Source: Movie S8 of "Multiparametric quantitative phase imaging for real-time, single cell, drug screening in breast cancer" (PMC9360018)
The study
The authors use label-free quantitative phase imaging, which measures the phase shift of light through a cell and converts it to cell mass, to follow how individual cells or small clusters of human breast cancer lines respond to drugs in 96-well plates.

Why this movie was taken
It is a close-up example of one tracked object under drug. The supplement lists it as a cluster of BT-474 cells (a HER2+ line) in 2 µM doxorubicin; the file order and caption agree, but the frames name neither line nor drug, and whether the object is one cell or several is not labelled. Drug was added about 3 h before imaging began. Single panel; no stain. Colour shows mass per area, from 0 (dark blue) to 2 pg/µm² (dark red). The red line is the automatically segmented boundary. Images were taken every 20 min with a 10× objective; the printed clock runs from 00 to 72 h. Scale bar 20 µm.

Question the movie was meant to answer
How do the mass and shape of this tracked object behave over time in the presence of doxorubicin?

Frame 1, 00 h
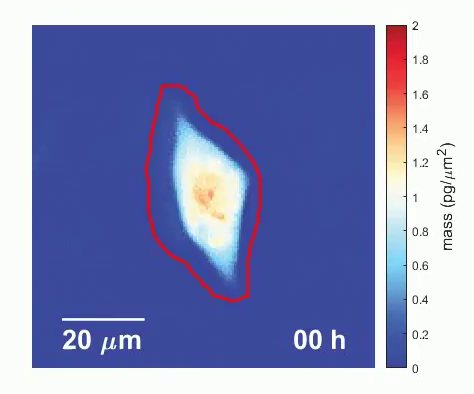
The tracked object is an attached breast cancer cell or small cluster, probably HER2-driven BT-474, that still looks intact and well spread about 3 h after drug was added. It stretches into a spindle about 40 µm long and 18 µm wide with tapered, thin ends, so its adhesions and cytoskeleton are still holding it under tension against the substrate. Dry mass, mostly protein, peaks near 1.4–1.5 pg/µm² in the middle and thins toward the edges. The thick centre probably holds the nucleus, and its densest patches could be nucleoli, though mass alone cannot identify them. No cleft divides the body, and its size would suit a single cell, but closely joined cells cannot be excluded.

In such cells, HER2 signalling through PI3K and MAPK normally drives biosynthesis, so mass rises until division. Doxorubicin intercalates into DNA and traps topoisomerase II on broken strands, activating damage checkpoints. BT-474 carries mutant p53, so its response may rely more on p53-independent arrest.

The experiment asks whether this object keeps growing, enlarges without dividing, stalls, or shrinks and dies. There is no rounding, blebbing or fragmentation yet; any DNA damage would be invisible here. The loose outline overstates the spread area.

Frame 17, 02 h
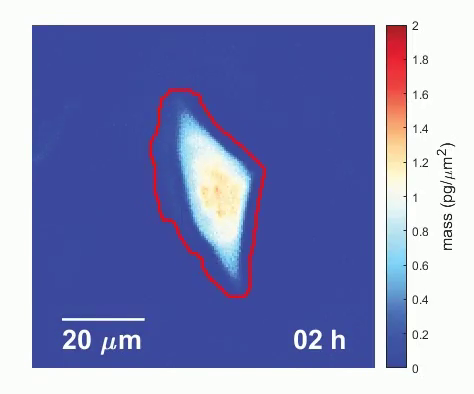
The cell or small cluster stays attached and alive-looking, but its densest interior material spreads out over these two hours. The compact patches near 1.4–1.5 pg/µm² break up, leaving small specks in a more even, rounded dense region about 12 µm across at roughly 1.2–1.3 pg/µm². That region would suit a single nucleus, though organelles packed around it could look the same.

If the patches were nucleoli, their fading would fit doxorubicin's known block of ribosomal RNA synthesis (PMC4770724), which can disrupt nucleoli. This is a guess: organelles moving apart, slight flattening of the cell or a focus change could also lower the peaks. Dry mass summed over the cell and its footprint both read about a tenth lower by 02 h, from roughly 390 to 340 pg and 430 to 390 µm². Protein turnover would hardly remove so much so fast, so part of the fading is probably measurement variation.

One lower flank draws in slightly, making the spindle slimmer, while both tips keep their hold, probably through modest adhesion and actomyosin remodelling. There is no rounding for mitosis and no blebbing, so neither division nor death is under way.

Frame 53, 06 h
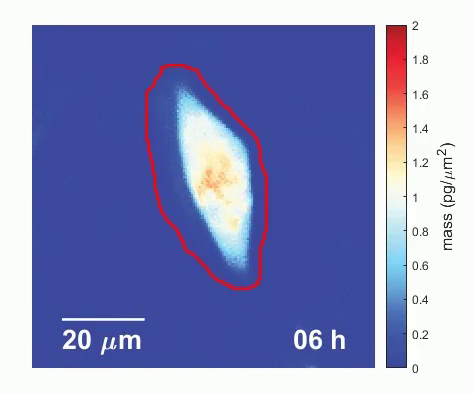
The cell or small cluster is still spreading and probably still gaining mass some 9 h into treatment. Its sharp flank corner blunts by about 3–4 h as the neighbouring edge bows outward, and the body lengthens from roughly 41 to 45 µm without losing width. Releasing one adhesion while the edge extends elsewhere would produce this reshaping. Because the larger footprint does not become thinner overall, biosynthesis has probably outpaced breakdown, although this is an estimate by eye. In other cells, damage-induced arrest can block division while growth continues, but too little time has passed to infer arrest here.

Dense patches near 1.4–1.5 pg/µm² return and keep shifting. The earlier fading was therefore not lasting, which weakens the nucleolar-disruption guess and favours moving organelles or small thickness changes. A separate dense lump near the lower tip by 6 h could be organelles or vesicles, and does not establish a second nucleus. The object neither rounds up nor blebs.

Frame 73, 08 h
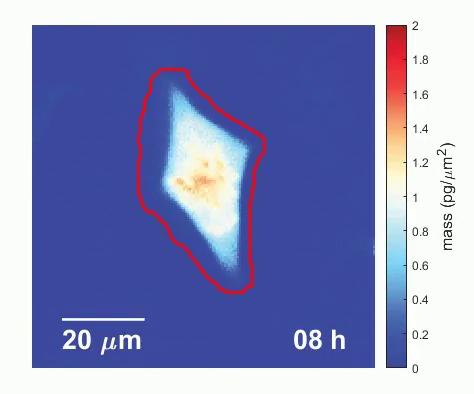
The cell or small cluster is still actively remodelling its grip on the substrate about 11 h into treatment. Soon after 06 h one flank pushes out a new corner, established by 07 h and kept through 08 h, while the opposite shoulder sharpens more gradually. The body widens from about 17 to 21 µm without clearly lengthening, turning the spindle into a four-cornered shape. Actin-driven protrusion followed by new adhesion would explain the quick advance. The edges between corners then straighten or curve inward, as in other cells where contractile actomyosin bundles pull between adhesion sites.

Dense material extends toward the new corner, with patches rising briefly to about 1.5–1.6 pg/µm² before easing to 1.4. Its continual rearrangement again favours organelle movement or local thickness changes. The upper arm looks thinner by 08 h, but the cell as a whole does not thin: its footprint runs about a tenth larger than at 04–06 h, near 500 µm², and its summed dry mass rises about as much, from roughly 410 to 450 pg. Continued biosynthesis fits this better than redistribution alone, although single readings scatter by several percent. The sustained tension and lack of rounding or blebbing argue against mitosis or death so far.

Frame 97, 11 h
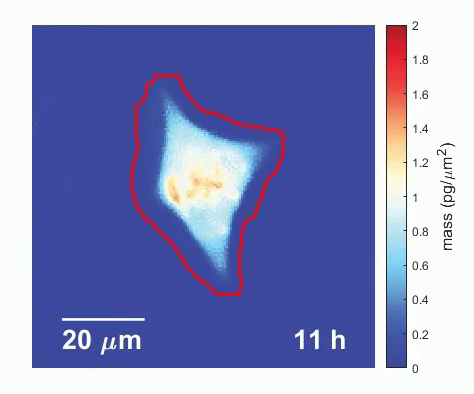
The cell or small cluster keeps spreading sideways about 14 h into treatment, now mainly at the shoulder opposite the corner it formed by 07 h. From about 09 h this shoulder advances gradually, drawing out into a thin, tapered arm. The body widens from about 21 to 24–25 µm while its long axis stays the same or shortens slightly. The edges on both sides of the arm curve further inward, as expected if actin-driven extension and new adhesion work against contractile tension.

Because the flanks hollow as the shoulder extends, the footprint stays near 500 µm². The lower arm thins from roughly 1.0 to 0.8–0.9 pg/µm² and summed dry mass shows no rise, averaging about 430 pg, so this spreading mostly redistributes existing mass. The central dense region persists, peaking near 1.4, while a patch beside the 07 h corner fades and returns more than once. Such reversals fit shuttling organelles or local thickening better than a lasting structure. Neither mitotic rounding nor blebbing appears, so any drug damage has not yet cost this object its adhesion or motility.

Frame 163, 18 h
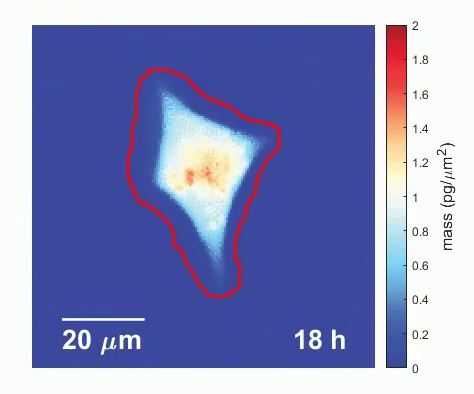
The cell or small cluster has stopped spreading sideways and is gaining mass, about 21 h into treatment. It holds its four-cornered, roughly 25 µm wide shape and a footprint near 510–520 µm², while summed dry mass rises by almost a tenth, from about 430 pg at 11–12 h to about 460 pg at 16–18 h. Contraction or flow from the arms could thicken the centre but would not raise the total, so continued biosynthesis fits better. The dense centre does not build steadily: its peak jumps from about 1.3–1.4 to 1.6–1.7 pg/µm² by 14 h, falls back to 1.4–1.5, returns to 1.6–1.7 at 17 h and eases by 18 h. Organelles clustering or small thickness changes could cause these swings; the patch beside the 07 h corner also comes and goes.

By 18 h the lower arm narrows to a faint, tapered tip as its flank curves inward, probably under actomyosin tension on a retained adhesion.

Growth without division would fit a damage-induced arrest; in other BT-474 cultures a lower doxorubicin dose builds up G2/M cells, mostly after 24 h (PMC4687141). Here 18 h without division proves little, as the cycle is slow. The object shows no mitotic rounding, blebbing or mass collapse.

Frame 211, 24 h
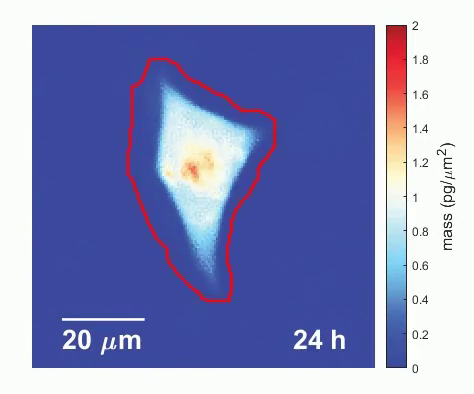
The cell or small cluster keeps its tensed, four-cornered shape while its lower arm slowly broadens, about 27 h into treatment. From about 22 h to 24 h the middle of the arm widens by roughly 2–3 µm, from about 5 to 7–8 µm, and in the last hour the inward-curved flank between that arm and the 07 h corner straightens and the corner blunts. A local change that leaves the other two corners in place fits protrusion along the flank, perhaps with a weakened adhesion or contractile bundle at the blunting corner.

The dense centre swings rather than following one course: its peak is about 1.5 pg/µm² at 19 h, 1.4 at 21 h, over 1.6 at 22 h, 1.4 at 23 h and 1.5–1.6 in a compact focus at 24 h, while the dense region around it shrinks. Clustering organelles or small thickness changes could explain this, and nuclear condensation is not shown. Summed dry mass averages about 460 pg throughout, so the earlier gain is kept but growth has levelled off. No division or blebbing is visible.

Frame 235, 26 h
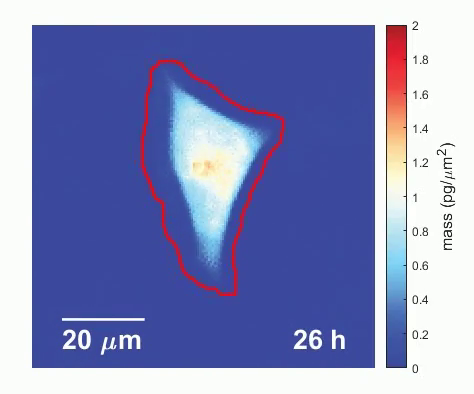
The cell or small cluster gives up most of the corner it formed by 07 h, about 29 h into treatment. The corner is blunt but holds until about 25 h, then flattens progressively over roughly the last hour as its flank draws into a smooth, shallow curve; the body narrows gradually, from about 24 to 22 µm. Such a local loss suits an adhesion weakening or sliding under actomyosin tension, rather than letting go in one snap. The other three tips remain drawn out, so it is not a general detachment. The 24 h blunting was therefore an early stage of this loss.

The patch beside the corner fades with it, so local thickening near that adhesion may have contributed to it. The compact central focus eases from about 1.5 to 1.3–1.4 pg/µm², and the dense region tilts toward the opposite flank. This reversal weakens the case for nuclear condensation and favours moving organelles or changing thickness. Summed dry mass averages about 450 pg, with no sign of renewed growth. There is no rounding, division or blebbing.

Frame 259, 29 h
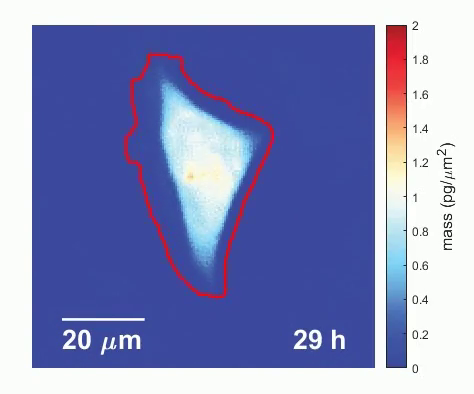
The cell or small cluster settles into a three-tipped, kite-like shape about 32 h into treatment and does not rebuild the corner it lost by 26 h. Its remaining tips stay drawn out and its width holds near 23 µm, so the surviving adhesions probably still balance actomyosin tension. The lower arm looks slightly broader by 29 h, but it widens, thins and partly recovers on the way, which suggests small edge fluctuations rather than sustained spreading.

The central focus rises briefly to about 1.4–1.5 pg/µm² near 27 h, then weakens and breaks up, leaving a speck near 1.3 in a paler centre. Dispersing organelles or slight flattening could explain this, and it argues further against nuclear condensation. Nothing here supports continued growth: mass is probably flat, though a small loss cannot be excluded by eye. The object survives without dividing, rounding or blebbing, consistent with arrest but also with BT-474's slow cycle.

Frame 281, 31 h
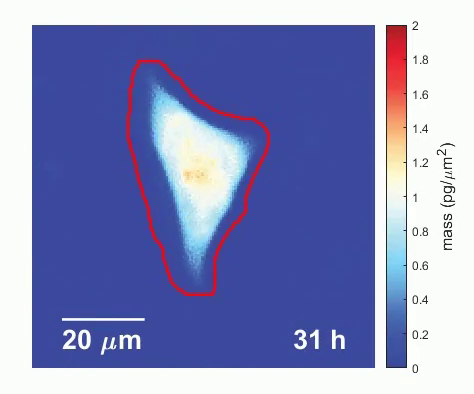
The cell or small cluster keeps its three-tipped, tensed shape about 34 h into treatment, so its remaining adhesions still hold. Its width stays near 23 µm, while the lower arm narrows, partly refills, then tapers again by 31 h. The edge between the upper tip and the shoulder curves inward more at the end, probably because actomyosin is pulling between those two anchors.

The pale centre I described at 29 h did not last: within roughly 20 min the dense region returns at 1.3–1.4 pg/µm², and much of the body becomes denser too. Biosynthesis could not add that much mass so fast, so slight thickening, inward flow or a measurement shift is more likely. The centre then fades near 30 h and partly recovers by 31 h, again favouring mobile organelles over nuclear condensation.

The rebound weakens the case for mass loss and still suggests a plateau. No division, rounding or blebbing appears.

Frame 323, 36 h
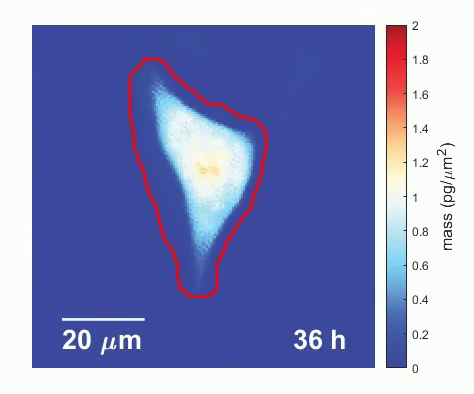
The cell or small cluster shifts its body toward the shoulder side about 39 h into treatment while its arms thin. By 32 h the flank below the shoulder bows outward and the pointed shoulder starts to blunt, while the inward curve between shoulder and upper tip largely straightens. The opposite flank then draws in gradually, clearest at 35–36 h, and the dense centre ends about 2–3 µm nearer the shoulder. Width stays near 24 µm, so protrusion on one side and actomyosin-driven retraction on the other probably balance. By 36 h the lower arm tapers to a faint thread, still apparently anchored.

From 32 h a close pair of specks near 1.2–1.3 pg/µm² persists in the centre. This stability fits my mobile-organelle reading less well; nucleoli or a lasting perinuclear organelle cluster are both possible. Because the arms thin without the centre becoming denser, mass looks flat or slightly lower. No division, rounding or blebbing appears, which still suits arrest without proving it.

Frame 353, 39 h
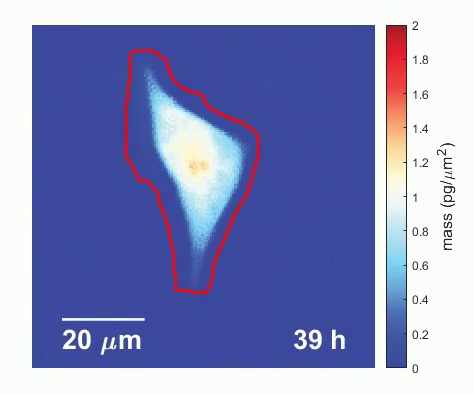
The cell or small cluster shifts its body back from the shoulder about 42 h into treatment, largely undoing the earlier move. By 37–38 h the opposite flank bows out again near the lost 07 h corner without forming a lasting tip. The shoulder then sharpens as the flank below it draws in, and the body narrows from about 24 to 22 µm. The upper tip draws out into a thin spike, advancing about 2 µm at the very end, while the lower tip draws in by a similar amount, so overall length barely changes. Actomyosin pulling between retained adhesions, with a little protrusion at the upper tip, would explain this seesaw.

The close pair of specks spreads into a looser patch by 37 h, so I overstated its stability. The dense centre reaches about 1.3–1.4 pg/µm² from 37 to 39 h, then shrinks to a compact focus near 1.3. Such a quick reversal suggests local thickening or moving organelles, not growth. Summed dry mass averages about 400 pg, roughly a tenth below the 450 pg or so held through 31 h, and the footprint shrinks as well, so the plateau is giving way to slow net loss. The object remains attached, without division, rounding or blebbing.

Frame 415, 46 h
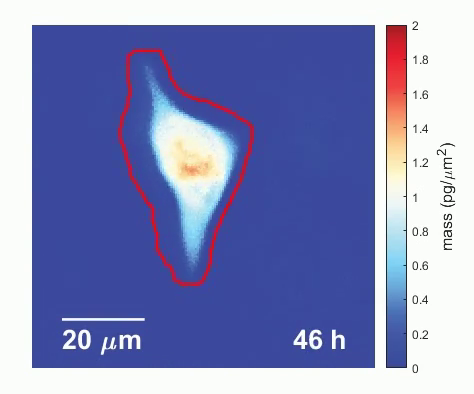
The cell or small cluster pulls mass inward and compacts around its centre, about 49 h into treatment. From about 42 h the lower arm narrows as its flanks curve inward. By 46 h the upper arm has also thinned to a thread, the shoulder has blunted, and the body has narrowed from about 22 to 21 µm. Both arms still trail to thin tips, so actomyosin is probably contracting against weakening but retained adhesions.

As the footprint shrinks by about a tenth, the centre thickens from about 1.3 to 1.5 pg/µm², mostly between 43 and 45 h, with brief dips. Summed dry mass does not rise with it, averaging about 390 pg and drifting slightly down, so inflow from the arms explains the thickening and growth does not. Unlike the earlier flickers, this dense region stays in place over several hours, with a fairly sharp lower border from 43 h. A thickening nuclear region or tightly packed perinuclear organelles would both fit. Partial retraction can precede mitotic rounding or death, but neither is visible, and the object still has not divided.

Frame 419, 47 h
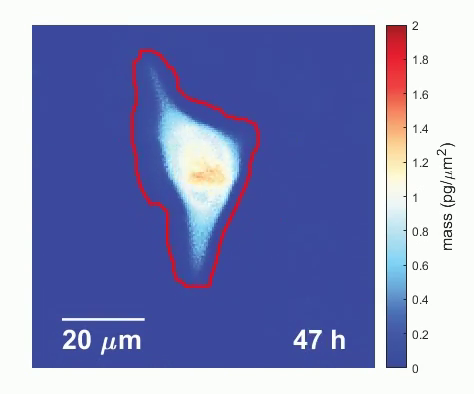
The cell or small cluster changes little biologically in this single step of roughly 20 min, about 50 h into treatment. The upper arm, body and lower arm all move about 1.5 µm toward the shoulder side, so most of the shift suits image drift rather than the body sliding. Beyond that, the flank opposite the shoulder draws in slightly and the body narrows from about 21 to 20 µm, while the upper arm thins further, now barely a thread. Actomyosin contraction against uneven adhesions would explain this small continued retraction.

The dense region travels with the body and keeps its sharp lower border, which suits a coherent nucleus or organelle cluster. Its peak eases from about 1.5 to 1.4 pg/µm² even as the footprint shrinks, and summed dry mass reads about a tenth lower. That is too fast for protein breakdown and close to the scatter of single readings, so it does not establish loss. No division, rounding or blebbing appears.

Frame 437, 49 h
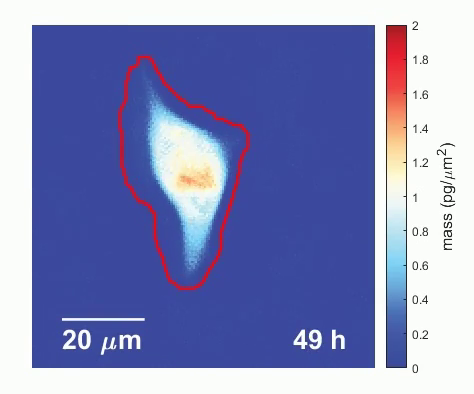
The cell or small cluster stays attached and largely holds its compact, tapered shape about 52 h into treatment, so the retraction seen through 47 h has paused. The body remains about 19–20 µm wide, with both arms still anchored at thin tips. In the last 20 min the body and both arms move together, about 1.5 µm away from the shoulder side. Sliding under uneven actomyosin tension could do this, but such shared motion suits image drift. The upper arm nonetheless looks shorter and fainter.

The dense centre rises to about 1.5 pg/µm², drops near 1.3 within about 20 min, then recovers to about 1.4–1.5. This is too fast for synthesis or breakdown, so thickness, moving organelles or measurement variation must be involved. Summed dry mass shows no trend across these two hours, averaging about 360 pg, a little below the 385 pg or so of the preceding hours. The sharp lower border persists, fitting a lasting nuclear or perinuclear structure. No division, rounding or blebbing appears.

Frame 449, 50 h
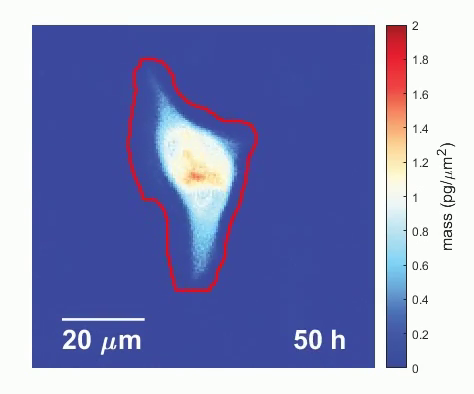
The cell or small cluster changes little about 53 h into treatment, holding its compact, tapered form at about 19 µm wide with both thin arms still anchored. In the last step the edge between the upper arm and shoulder curves inward slightly more, and a faint point reappears at the shoulder. Actomyosin pulling between retained adhesions could explain this, but one step is too little to call it renewed spreading. The body and both tips end about 2 µm toward the shoulder side, roughly reversing the shift seen by 49 h, which strengthens the case for image drift over cell sliding.

The dense centre fades from about 1.4–1.5 to 1.2–1.3 pg/µm², then recovers into a small focus near 1.5–1.6. Regrouping organelles, local thickening or measurement variation would fit better than growth, so mass still looks flat by eye. The dense region keeps its sharp lower border, and there is no division, rounding or blebbing.

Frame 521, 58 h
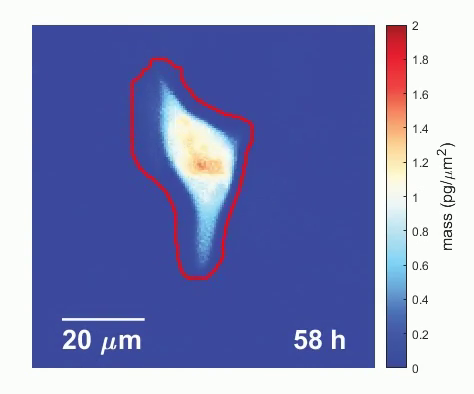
The cell or small cluster slowly shortens and tightens over these eight hours, about 61 h into treatment, while staying attached. Up to 53 h it relaxes slightly: mass refills the thread-like upper arm as the body pales and the centre drops to about 1.2 pg/µm². From 54 h the body compacts again. The lower arm thins as its flanks curve inward, both tips draw in, and the shoulder regains a modest point. By 58 h the object is roughly 3 µm shorter and 18 µm wide, probably because actomyosin is pulling against retained but slowly yielding adhesions.

The centre recovers to about 1.4–1.5 by 54 h, peaks near 1.5–1.6 at 55–56 h and ends near 1.4–1.5. Because it dims as the upper arm fills and densifies as the arms retract, redistribution explains this better than growth. Summed dry mass meanwhile falls by about a tenth, from roughly 370 pg near 50 h to about 330 pg by 57–58 h, with the footprint shrinking in step, so breakdown or export now outpaces synthesis. The sharp lower border persists, so the structure it bounds is probably stable. Slow loss without division, rounding or blebbing suits a cell that is arrested or failing to renew its mass, but does not prove it.

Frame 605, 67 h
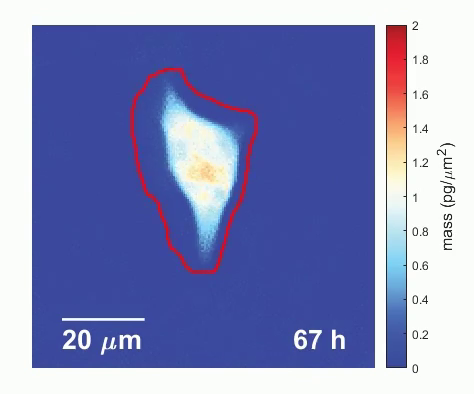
The cell or small cluster evens out its mass along its length while slowly shortening, about 70 h into treatment. Mostly by 61 h, the centre falls from about 1.5 to 1.2–1.3 pg/µm² as the base of the lower arm broadens and fills to about 1.0–1.1. The centre then fluctuates, ending near 1.3. Cytoplasm or organelles moving toward the arm base could explain this, perhaps with slight flattening. Both tips draw in, making the object about 3 µm shorter, while its width stays near 18 µm and a faint point persists at the shoulder, so actomyosin probably still pulls on retained adhesions.

The centre dims even as the arms shorten, so the inward-flow link I drew at 58 h does not always hold. The sharp lower border also softens by 67 h, weakening the case for a stable boundary. Mass looks flat or slightly lower by eye, with no division, rounding or blebbing: prolonged survival without clear growth.

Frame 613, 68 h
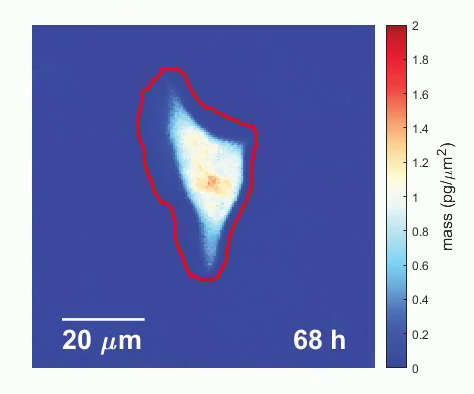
The cell or small cluster tightens modestly about 71 h into treatment, probably as actomyosin pulls between adhesions that still hold. The edge between the upper tip and shoulder begins to hollow in the first 20 min and curves in further in the next, sharpening the shoulder into a clear corner. Mostly in that second step, the opposite flank straightens and draws in and the lower arm narrows. Both tips stay drawn out, so the slow shortening seen by 67 h pauses. The tips, shoulder and dense centre also move roughly 2 µm together, which suits image drift better than migration.

As the flanks pull in, the centre gathers into a small focus near 1.4–1.5 pg/µm², up from about 1.3, and the shoulder side of the body becomes slightly denser. Inward flow or local thickening explains this better than synthesis within minutes, so mass still looks flat by eye. The object neither divides, rounds up nor blebs.

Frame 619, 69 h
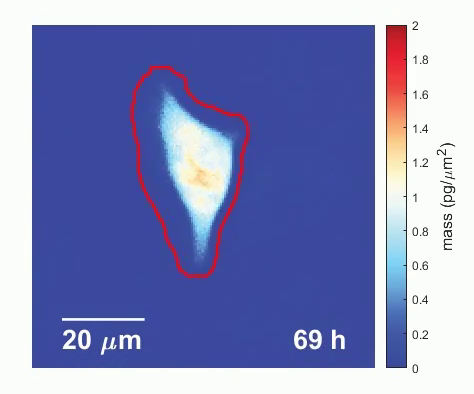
The cell or small cluster partly relaxes the hollow it formed by 68 h, about 72 h into treatment, while keeping its attachments. The edge between the upper tip and shoulder straightens in a single step of roughly 20 min and then holds. A little protrusion there, or easing of actomyosin tension between the two anchors, would explain this. The shoulder corner and both tips persist with little change in body width, so the tightening at 68 h was a passing adjustment. In the final step the shoulder, dense centre and lower tip shift together by about 2.5 µm, suggesting image drift rather than migration.

The central focus eases from about 1.4–1.5 to 1.3 pg/µm² and becomes an irregular, branched patch as the edge relaxes. Slight local flattening or moving organelles suit this better than mass loss, so total mass still looks flat by eye. The object still shows no division, rounding or blebbing.

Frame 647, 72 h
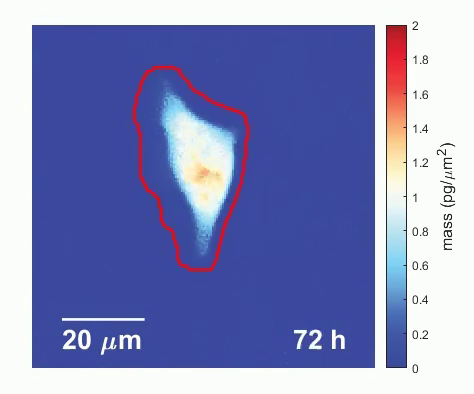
The cell or small cluster ends the movie alive-looking, attached and undivided, about 75 h into treatment. Early on, the body pales and the centre drops to about 1.2 pg/µm² while the lower arm broadens and fills. From about 70 h this reverses: the arm thins, its tip drawing in by about 1 µm, and the centre rebuilds to about 1.4–1.5, with one further dip. Inflow from the arm, probably driven by actomyosin, would explain part of this, with slight thickening. The branched patch returns in much the same form and place, so a coherent nuclear region or organelle cluster now fits better than freely moving organelles.

Over the whole movie, the object returns close to its starting width and peak density, but not to its starting mass. Summed dry mass rises by about a quarter to roughly 460 pg by 18 h, holds to about 31 h, then declines to about 310 pg, some 15% below the start, and the footprint ends about 15% smaller. Growth followed by slow loss, without a sudden step, suits a cell that can no longer renew its mass after drug damage, but the movie does not report the cause. No mitotic rounding, blebbing or sudden mass collapse appears.

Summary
The tracked object behaves as a living, attached body whose shape reflects actin protrusion, substrate adhesion and probably actomyosin contraction. At 00 h, about 3 h after drug, it was a spindle roughly 18 µm wide. From 06 to 11 h it extended new corners, and by 18 h it was four-cornered and about 25 µm wide. One corner flattened progressively over about the last hour before 26 h, leaving three tips. The body then swayed sideways (31–39 h), compacted to about 19 µm from roughly 42 to 49 h, and shortened slowly to the end. At 72 h it was again about 18 µm wide, with two tapered ends and a shoulder.

Its dense centre varied between about 1.2 and 1.7 pg/µm², often faster than synthesis or breakdown allows, so material, thickness or the measurement itself shifted. Doxorubicin is known to trap topoisomerase II and activate damage checkpoints, and in other BT-474 cultures a lower dose builds up G2/M cells (PMC4687141), but no damage or arrest was measured here. The object showed no division, mitotic rounding, blebbing or sudden collapse.

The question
The movie answers this well for one object. Shape: spreading by 18 h, asymmetric retraction by 36 h, compaction by 50 h, and a narrow, attached form at 72 h.

Mass, read back from the colour scale and summed over the cell, rises from about 360 pg in the first 2 h to about 460 pg at 18–24 h (up about a quarter), stays near 450 pg to about 31 h, then falls steadily to about 310 pg at 66–72 h. That is a third below the peak and about 15% below the start. The footprint follows, from about 410 to 530 and then 360 µm². Single readings scatter by about 6%, so only changes over several hours count, and my step-by-step "flat" readings missed the decline.

The paper's matched DMSO movie of a BT-474 object (Movie S5) is a useful contrast: it gains a similar quarter by 18–24 h but keeps growing, from about 285 to about 510 pg, rounds up near 52 h and splits in two by 53 h. Early growth here therefore looks normal, and the divergence comes after about 18–24 h. With one object per condition, this fits a drug effect but does not prove it.

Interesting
1. The object grows early, plateaus for about half a day, then loses mass steadily without dying. Synthesis may outlast DNA damage before transcription or ribosome production fails; doxorubicin is known to inhibit ribosomal RNA synthesis (PMC4770724). I am confident of the mass course, less so of the cause. Compare many treated and DMSO objects, and measure nascent RNA and protein at 18, 30 and 50 h.

2. The long axis persists while side corners come and go. Adhesions at the ends may be more stable than those at the flanks, and the loss before 26 h, spread over about an hour, suggests a local adhesion weakening under tension rather than snapping. I am confident of the shapes, less so of the mechanism. Image paxillin and F-actin live, and inhibit ROCK or myosin II.

3. A dense centre with a sharp lower border persists from about 43 to 58 h, softens by 67 h, and a branched patch recurs between 69 and 72 h. This could be a nucleus with nucleoli, or packed perinuclear organelles. Confidence in its identity is low. The object's total, 310–460 pg, lies at or below what the single DMSO body carried before it divided once, so one cell is plausible despite the "cluster" caption. Combine mass imaging with nuclear, membrane, nucleolar and lysosomal markers, and add γH2AX.

